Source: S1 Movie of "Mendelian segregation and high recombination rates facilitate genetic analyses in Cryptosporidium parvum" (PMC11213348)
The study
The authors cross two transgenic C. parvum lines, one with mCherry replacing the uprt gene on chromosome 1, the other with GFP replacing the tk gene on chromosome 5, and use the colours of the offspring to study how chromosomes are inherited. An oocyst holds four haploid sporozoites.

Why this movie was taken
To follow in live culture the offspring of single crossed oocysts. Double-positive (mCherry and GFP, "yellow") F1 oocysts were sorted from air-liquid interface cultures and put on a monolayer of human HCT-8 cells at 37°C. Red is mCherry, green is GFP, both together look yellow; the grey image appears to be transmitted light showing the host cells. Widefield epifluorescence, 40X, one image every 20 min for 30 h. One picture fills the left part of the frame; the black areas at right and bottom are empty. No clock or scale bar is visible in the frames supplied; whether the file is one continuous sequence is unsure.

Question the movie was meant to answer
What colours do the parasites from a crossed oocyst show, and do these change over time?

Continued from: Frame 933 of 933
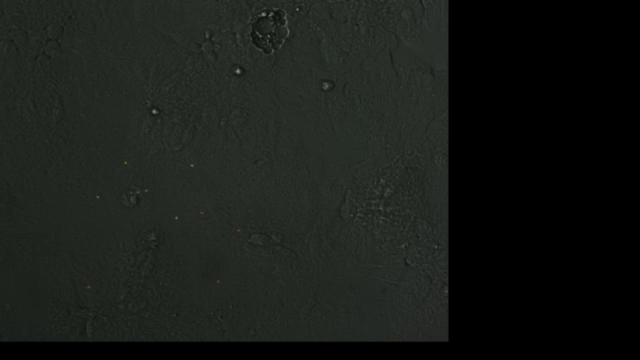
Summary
Sorted double-positive *Cryptosporidium* oocysts carry mCherry and GFP made before or during meiosis, so young parasites can show proteins whose genes they did not inherit. Growth dilutes that protein and new synthesis reveals each haploid genotype. Four tiny bodies were present at the start, the number of sporozoites in one oocyst. One moved, stopped beside a host cell and was lost by the fourth picture; three stayed put for most of the movie among HCT-8 cells that rounded, divided and respread. Excystation and invasion were not seen. All three residents first carried mCherry with some GFP, then faded. The file shows 32 pictures: about ten hours at the stated 20 minutes each, or hourly samples of 30 hours. Ten hours fits known meront timing far better, and times here use it. From about 7–8 hours two bodies brightened steadily and grew: one in both markers, the other in mCherry alone. The middle one lost both proteins and made neither, then vanished at about 9.3 hours. At about 10 hours both bright meronts disappeared together, leaving seven double-positive and three mCherry-only points, probably merozoites, which stayed nearly still into the last picture, as if settled on or in new host cells.

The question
Yes, the colours change. The parasites begin with both proteins (frames 1, 89, 119), fade (about frames 509–600) and then diverge: both markers in one, mCherry without detectable GFP in another (clear from frame 719 to 869), and no reporter in the third (frames 779–809). The early double signal therefore reports protein from the zygote, and the late signal the genes each haploid parasite inherited. Merozoites keep the markers of their likely parent meront (frames 899–933), supporting stable mitotic inheritance. No GFP-only parasite was seen; the fourth body was lost before its genotype could show. The marker-free reading of the third could instead be death or silence. Descent from one oocyst is likely but unproven, and faint early tints are distorted by compression.

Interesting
1. If all four bodies came from one oocyst, a both, an mCherry-only and a marker-free product make this a tetratype, and the lost body should have been GFP-only. In conventional meiosis a tetratype for two chromosomes requires a crossover between a marker and its centromere, although *C. parvum* chromosomes have been reported to be holocentric (PMC13739221), so a single centromere position may not apply. Confidence is moderate to low. Isolating single oocysts and sequencing all four products would test it.

2. Reporter brightness rose only after about seven hours and then roughly doubled every 50 minutes until egress. In other cultures the parasite stays single-nucleated for about eight hours and then divides about hourly, with egress at about 12.6 hours (PMC9015140). Reporter output may therefore follow genome copies or growth. Confidence is moderate, given the uncertain clock. Time-stamped imaging of the reporters with a nuclear marker would test it.

3. The merozoites scattered over one to several host-cell widths, then stayed put, while a host cell at the double-positive meront's site was rounded. This could mean brief gliding followed by quick attachment, with egress damaging the host. Confidence is moderate for settling and low for damage, because mitosis looks similar. Imaging every few seconds with a membrane-integrity dye and an invasion stain would test both.

